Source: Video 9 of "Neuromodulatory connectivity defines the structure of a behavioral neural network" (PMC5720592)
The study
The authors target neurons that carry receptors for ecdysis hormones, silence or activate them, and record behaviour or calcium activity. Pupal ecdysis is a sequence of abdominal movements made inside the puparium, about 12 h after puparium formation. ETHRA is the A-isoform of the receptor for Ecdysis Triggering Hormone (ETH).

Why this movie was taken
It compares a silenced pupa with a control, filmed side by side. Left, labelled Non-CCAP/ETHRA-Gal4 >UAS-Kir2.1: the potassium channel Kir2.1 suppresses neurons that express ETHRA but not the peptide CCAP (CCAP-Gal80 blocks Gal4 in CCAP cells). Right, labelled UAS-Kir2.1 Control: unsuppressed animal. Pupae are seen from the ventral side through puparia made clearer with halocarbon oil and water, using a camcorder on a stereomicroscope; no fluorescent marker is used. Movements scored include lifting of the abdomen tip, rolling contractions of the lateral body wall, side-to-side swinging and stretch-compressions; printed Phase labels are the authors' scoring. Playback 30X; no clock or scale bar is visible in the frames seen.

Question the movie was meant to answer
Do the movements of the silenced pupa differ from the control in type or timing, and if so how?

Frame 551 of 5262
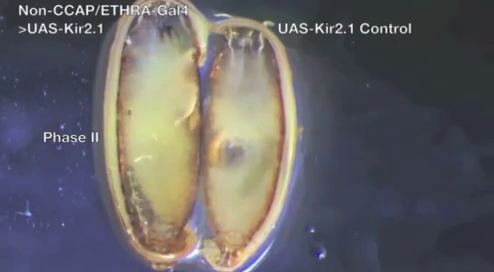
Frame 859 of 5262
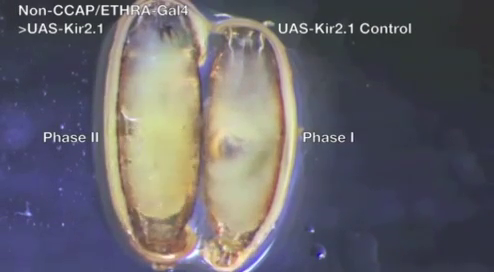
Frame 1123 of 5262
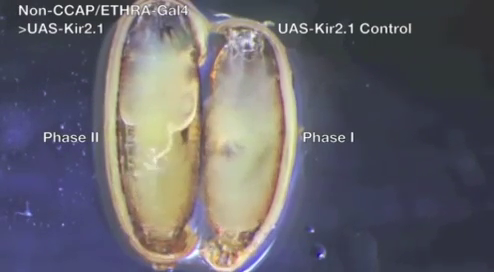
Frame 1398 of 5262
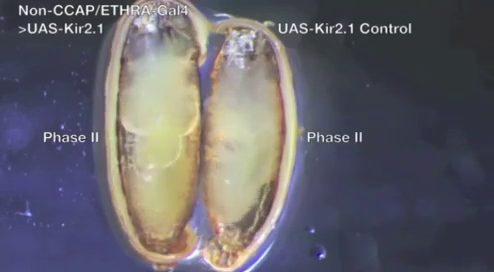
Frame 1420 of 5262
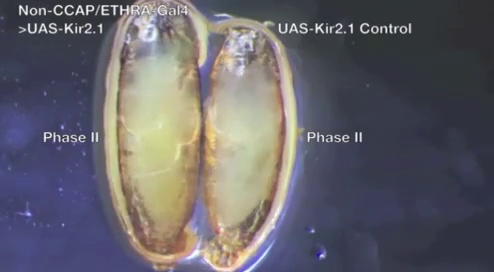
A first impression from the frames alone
Head probably everts before gas reaches the front in the silenced pupa, the reverse of the control. Seen: mouth hooks come into view in the silenced pupa by 451 (about 325 in the notes), yet bright crumpled contours and a clear front chamber appear only at about 1250-1420. In the control the contours are present by 1052-1123 and the hooks appear only by 1503. Established: gas moving forward is thought to detach the front before head eversion. Inference: forward gas may not be required for eversion, and the non-CCAP ETHRA neurons may help coordinate the two events.

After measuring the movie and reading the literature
Head likely everts before gas reaches the front
In one fly pupa with a set of hormone-receptor neurons silenced, the mouth hooks shifted and the wing edges appeared about 900 movie frames before a clear gas-like space formed at the front, whereas in four of four pupae without silenced neurons that space formed first.

What is missing comes first: only one pupa of this genotype is available, from the ventral side, so neither repetition nor hidden dorsal gas could be tested.

Before a fly pupa everts its head it expels a gas bubble from the abdomen, first backwards and later forwards around the body (PMC8331185). Lateral swings then raise pressure in front and push the head out. The first reader noticed that one silenced pupa seemed to reverse the last two steps.

The order is real in the pixels. In the silenced pupa the Phase II label appears near frame 280, and the mouth hooks jump backwards between 316 and 325, settling by about 397. Edges read as wing margins rise on the flanks at 343 and 352. The front contours do not change until 1234, and a clear chamber opens only at 1405. In the control, contours crumple at 1108-1126, Phase II begins near 1378, a flank edge appears at 1459 and hooks show at about 1477-1504. No splice, drift or repeated frame explains this.

The control's order is the usual one: four of four other unsilenced pupae show a front space before the hooks swing. An ETHRB-silenced pupa shows hooks first by about 30 frames, with its bubble still inside.

Counted from Phase II, the hook and flank changes come at roughly similar delays in both animals; gas arrival is what moved. I infer that gas stayed at the rear and flanks because the animal filled its case. The authors call this genotype commonly bloated, but volume was not measured here. A short Phase I alone is not enough: one activated pupa with Phase I cut short kept the usual order.

Some results go against the reading. Visible hooks are not proof of eversion, as the CCAP-R-silenced pupa shows. The yellow tissue edge hardly moved. The front brightened slightly before 1225, which might be a thin gas film.

Coordination by the silenced neurons is untested against a mechanical side effect. That front gas is not required is reasonable but close to known: pupae made to swing without pre-ecdysis still evert (PMC4581697), and the source reports Phase II without bubble displacement in ETHRB pupae. The source text retrieved does not report the order seen here, its Methods do not score it, and Figure 7D plots durations only. What is left as new is where gas lies when one head everts: a sound single-animal observation of modest interest.

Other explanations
1. Gas was already at the front, dorsally or under the title, before 316 (about 20%). For: ventral view only (Methods), title overlap, slow brightening before 1225. Against: ventral contours change abruptly only at 1234.
2. The hook jump is detachment or partial eversion, with full eversion at 1234-1405 (about 20%). For: in Video 3 the CCAP-R-silenced pupa shows dark hooks from about 1247 with gas at the rear and no visible wings or swinging; a second large motion peak at 1405; no shift of the yellow edge. Against: flank edges at 343 and 352 and a hook pose fixed from about 397.
3. Short Phase I leaves gas behind (contributor, about 25%, overlaps with the main account). For: Phase I label-to-label is about 270 frames or less against about 640. The ETHRB pupa, with no Phase I, keeps its bubble and shows hooks slightly first. Against as sole cause: the Video 2 pupa had Phase I cut short, yet contours (129-149) and chamber (159) preceded hooks (181), 1 of 1 pupa.
4. The non-CCAP ETHRA neurons actively coordinate the two events (about 10%). Untested; nothing here separates it from a mechanical side effect.
5. Editing or focus artefact (under 3%): no repeated frames, no drift.

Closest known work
Nearest: PMC4581697 (Kim 2015, opened, passages read). It defines bubble translocation as pre-ecdysis; eversion follows the switch to swinging by 1.2 min in controls and 3.2 min after kinin-cell killing; 8 of 31 kinin-ablated pupae skipped pre-ecdysis; cooling CCAP>TRPM8 pupae induced swinging and head eversion with no pre-ecdysis. Same: eversion is tied to Phase II and can occur without the phase that moves the bubble. Left as new: the position of gas at the moment of eversion, which the passages read do not score.
PMC8331185 (Elliott 2021, opened, passages and a section read): Phase I expels the bubble; air then goes backwards and later forwards; rolling contractions push air forward and may ease separation of the dorsal wall; swings raise front pressure to evert the head. Same: the mechanism. Differs: the role of air in separation is only suggested.
PMC5720592 (source, opened): see above.
Diao 2016 (PMC4701084 tried, not available), cited by the source for bloating; not checked.

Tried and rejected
Yellow tissue edge as a sign of eversion: almost no shift, and it counts mildly against. Short Phase I as sole cause: weakened by Video 2. Hook visibility as a sufficient sign of eversion: rejected by the CCAP-R pupa in Video 3, so a second sign, the flank edge, was added. ETHRB pupa as a full repeat: not accepted, since its contours follow within about 30 frames and its bubble remained in the body. Case width as proof of bloating: not accepted, it measures the case. Five literature searches found no title or abstract that reports the order of gas and eversion.

